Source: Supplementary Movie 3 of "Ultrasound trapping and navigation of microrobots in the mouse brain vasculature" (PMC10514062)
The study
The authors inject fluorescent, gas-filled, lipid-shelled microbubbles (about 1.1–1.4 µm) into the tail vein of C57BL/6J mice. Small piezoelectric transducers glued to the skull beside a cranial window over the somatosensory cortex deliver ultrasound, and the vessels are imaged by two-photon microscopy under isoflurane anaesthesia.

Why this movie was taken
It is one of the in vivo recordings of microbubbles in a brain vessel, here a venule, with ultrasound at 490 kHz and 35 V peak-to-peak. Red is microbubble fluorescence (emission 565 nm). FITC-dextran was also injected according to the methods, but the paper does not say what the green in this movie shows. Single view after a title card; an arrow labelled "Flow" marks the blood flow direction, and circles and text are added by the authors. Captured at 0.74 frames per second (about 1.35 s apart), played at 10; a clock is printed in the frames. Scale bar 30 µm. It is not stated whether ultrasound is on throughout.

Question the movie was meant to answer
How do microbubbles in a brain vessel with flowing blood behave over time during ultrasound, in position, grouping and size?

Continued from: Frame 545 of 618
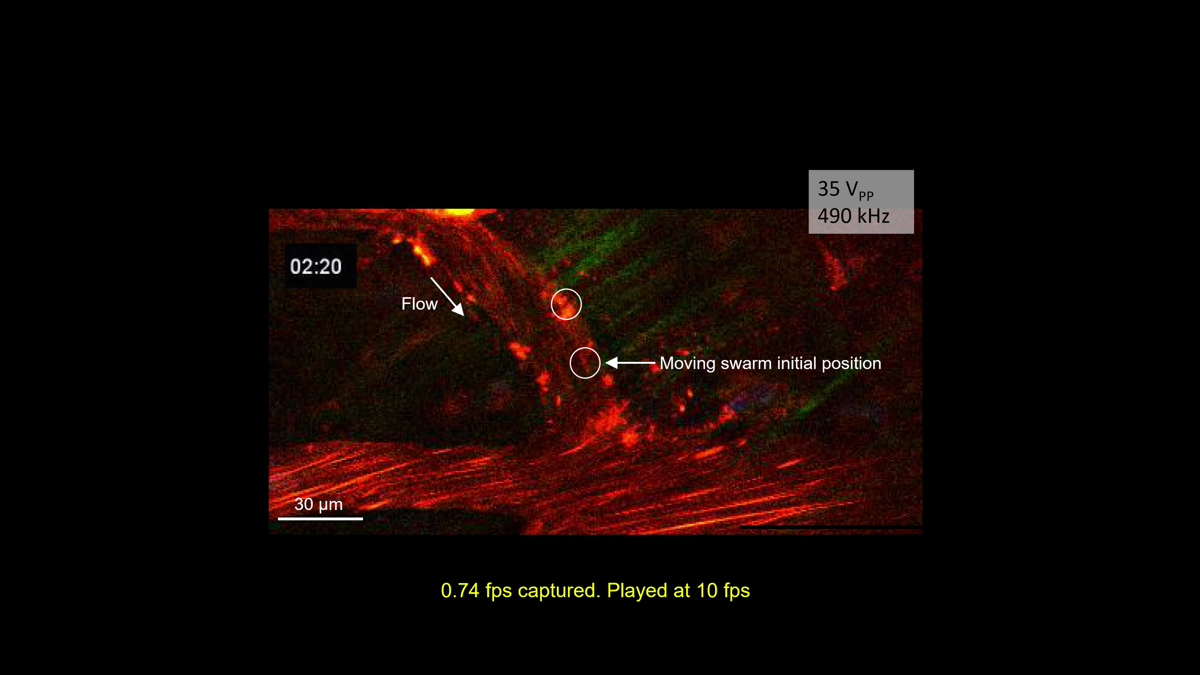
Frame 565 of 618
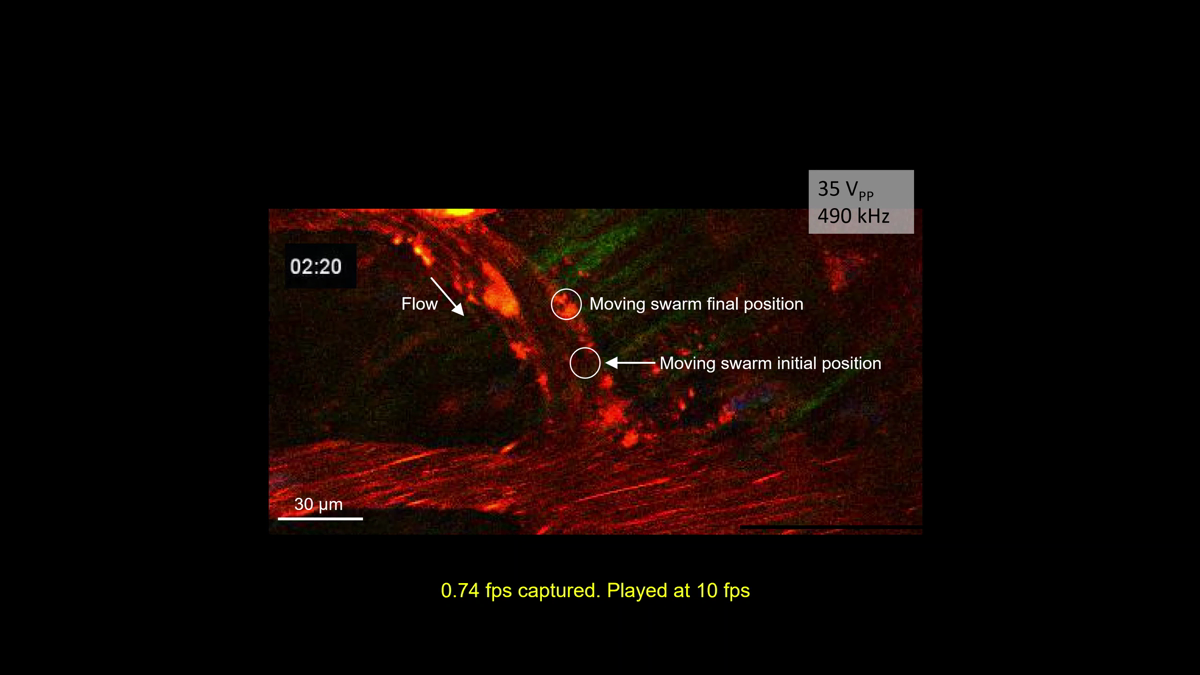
The venule keeps its marked cluster while large bubble groups pass close by. Over about 9 s by the earlier pace, the cluster stays within the circle that the authors now label as its final position, still about 10 µm across and grainy, with no clear advance or growth. The label endorses a net upstream displacement of about 22 µm but adds no evidence about the force behind it, so balanced acoustic force and drag, or adhesion, remain open.

Blood supplies bubbles mostly along the opposite side here. A group roughly 30 µm long spreads over the fixed patch, then clears and leaves that patch behind, so it too was not lastingly captured. Another, about 20–25 µm long and 9 µm wide, now occupies the lumen farther upstream. It could be a loose swarm or passing bubbles drawn out by scanning, and one capture cannot show whether it is held. At the cluster-side corner, bubble signal spreads and regathers into compact patches, again fitting leaky retention.

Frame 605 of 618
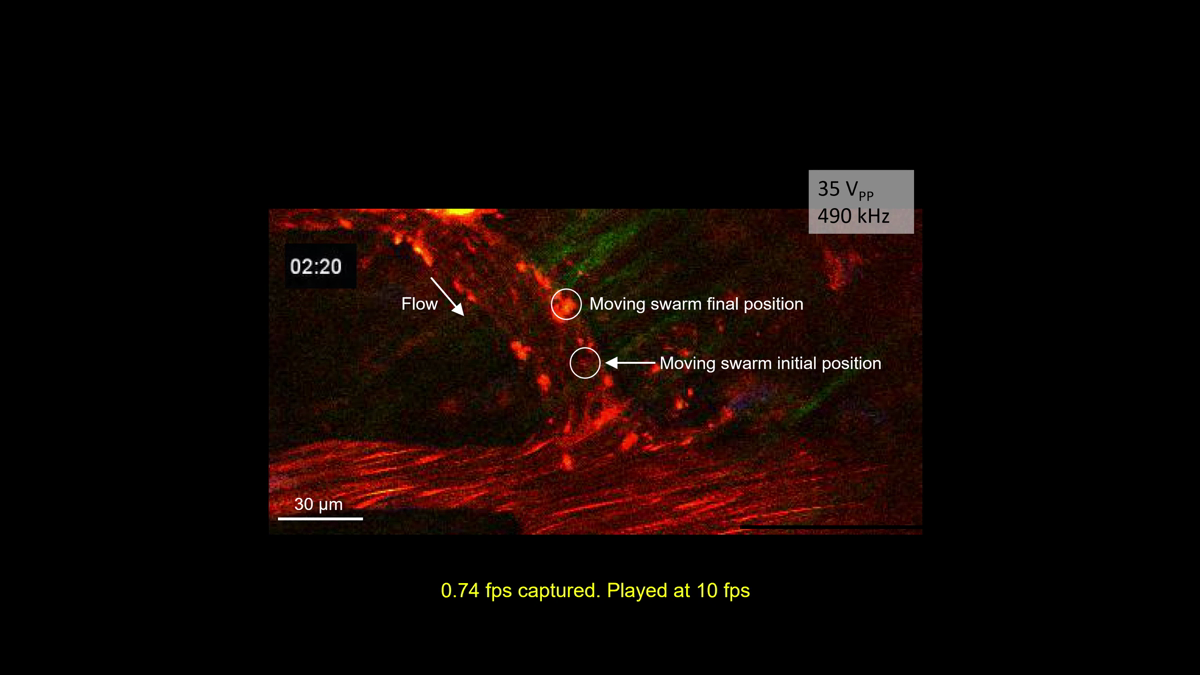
The marked cluster edges upstream within its final circle, by about 1 µm over roughly 18 s at the earlier pace, while the venule sheds bubbles from the junction. It looks fuller on its upstream side once, but returns to its earlier size, about 7 by 11 µm, so again no lasting capture or growth is seen.

The large group in the lumen is replaced in the next view by a ring of small spots about 11 µm across, nearer the opposite wall, and that is gone one view later. The two may be the same bubbles rearranged, a new group, or bubbles around a passing blood cell; either way they were in transit or only briefly held. A compact body beside the fixed patch opposite also vanishes within one view, while that patch persists.

The cluster-side corner shows its leaky holding most clearly here. Blood draws signal from it into a streak roughly 50 µm long that curves into the larger vessel. The corner never empties, and compact groups build up again and finally spread across the junction mouth. Slow flow where the streams meet probably retains bubbles until faster blood strips them away, though acoustic attraction may help them gather.

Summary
The venule drains blood into a larger vessel while a few bubble clusters resist that flow at its walls, where drag is lowest. The marked cluster starts at 0 s, roughly 5–8 µm across, and shifts only about 2 µm in 20 s. It then climbs upstream to about 12 µm by 65 s, at up to 0.3 µm/s, and holds there until about 130 s. It steps to about 16 µm by 146 s, pauses, and moves on from about 185 s to end 21–22 µm from its start by roughly 240 s (estimated, because the clock stops at 140 s). Travel therefore comes in bouts, averaging near 0.1 µm/s. From about 38 s, small spots a few micrometres ahead travel with it. Blood meanwhile carries other bubbles past as streaks (70, 113, 139 s), and groups touching the cluster are usually gone by the next capture. A patch on the opposite wall wanders up to 3 µm across the flow but not upstream, so tissue drift does not explain the advance. Acoustic force in the slow wall layer probably drives the cluster, but the movie does not measure force.

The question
Partly answered. Position is clearest: bubble signal persists at the wall and moves about 22 µm against flow (frames 55, 153, 229, 435 and 605). Grouping is visible but mostly brief, as at 98–99 s (frames 291–297) and 125–126 s (frames 351–357); one patch in the opposite-wall row near the inlet does enlarge lastingly, though focal drift may contribute. Growth of the marked cluster is transient: its persistently bright area rises from about 50 to 80 µm² by 60–70 s, peaks near 105 µm² at 101–108 s, then falls to about 60 µm² by 150 s and 35–50 µm² at the end. It does not finish larger than it began, contrary to the title card. Bubble signal saturates in the cluster, so bubble number cannot be read, and late focal drift may hide part of it. No interval here is marked ultrasound-off, so the movie cannot show that sound causes the retention or travel, and 1.35 s sampling hides individual captures.

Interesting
First, the bouts and holds along endothelium could mean that a cell carries the bubbles. In other systems T cells can crawl against shear, whereas neutrophils usually do so only when Mac-1 is blocked [PMC10651737]. Rings of spots about 10 µm across, each in a single capture (138, about 204 and 222 s), might be bubbles around passing cells. I think acoustic transport is likelier, with moderate to low confidence. Leukocyte labelling (CD3, Ly6G, CD45) and switching ultrasound off and on would test this.

Second, the junction corner on the cluster's side keeps bubble signal at every capture while its outline fluctuates and streaks drain from it. Sheltered flow where the streams meet probably prolongs bubble residence; I am confident of the persistence, less so of the cause. Faster line scans with plasma tracer, with and without ultrasound, could map local shear.

Third, bubble-channel spots lie outside the venule's visible wall beside the junction and change between views. Another patch farther into the tissue is visible at the start, fades and returns late, roughly as the fibrous bands do, so focal drift probably explains it rather than new leakage. The spots could be small vessels, perivascular macrophages with bubble dye, autofluorescence or leakage; confidence is low. Depth stacks, CD206 labelling and a pre-injection recording would help.

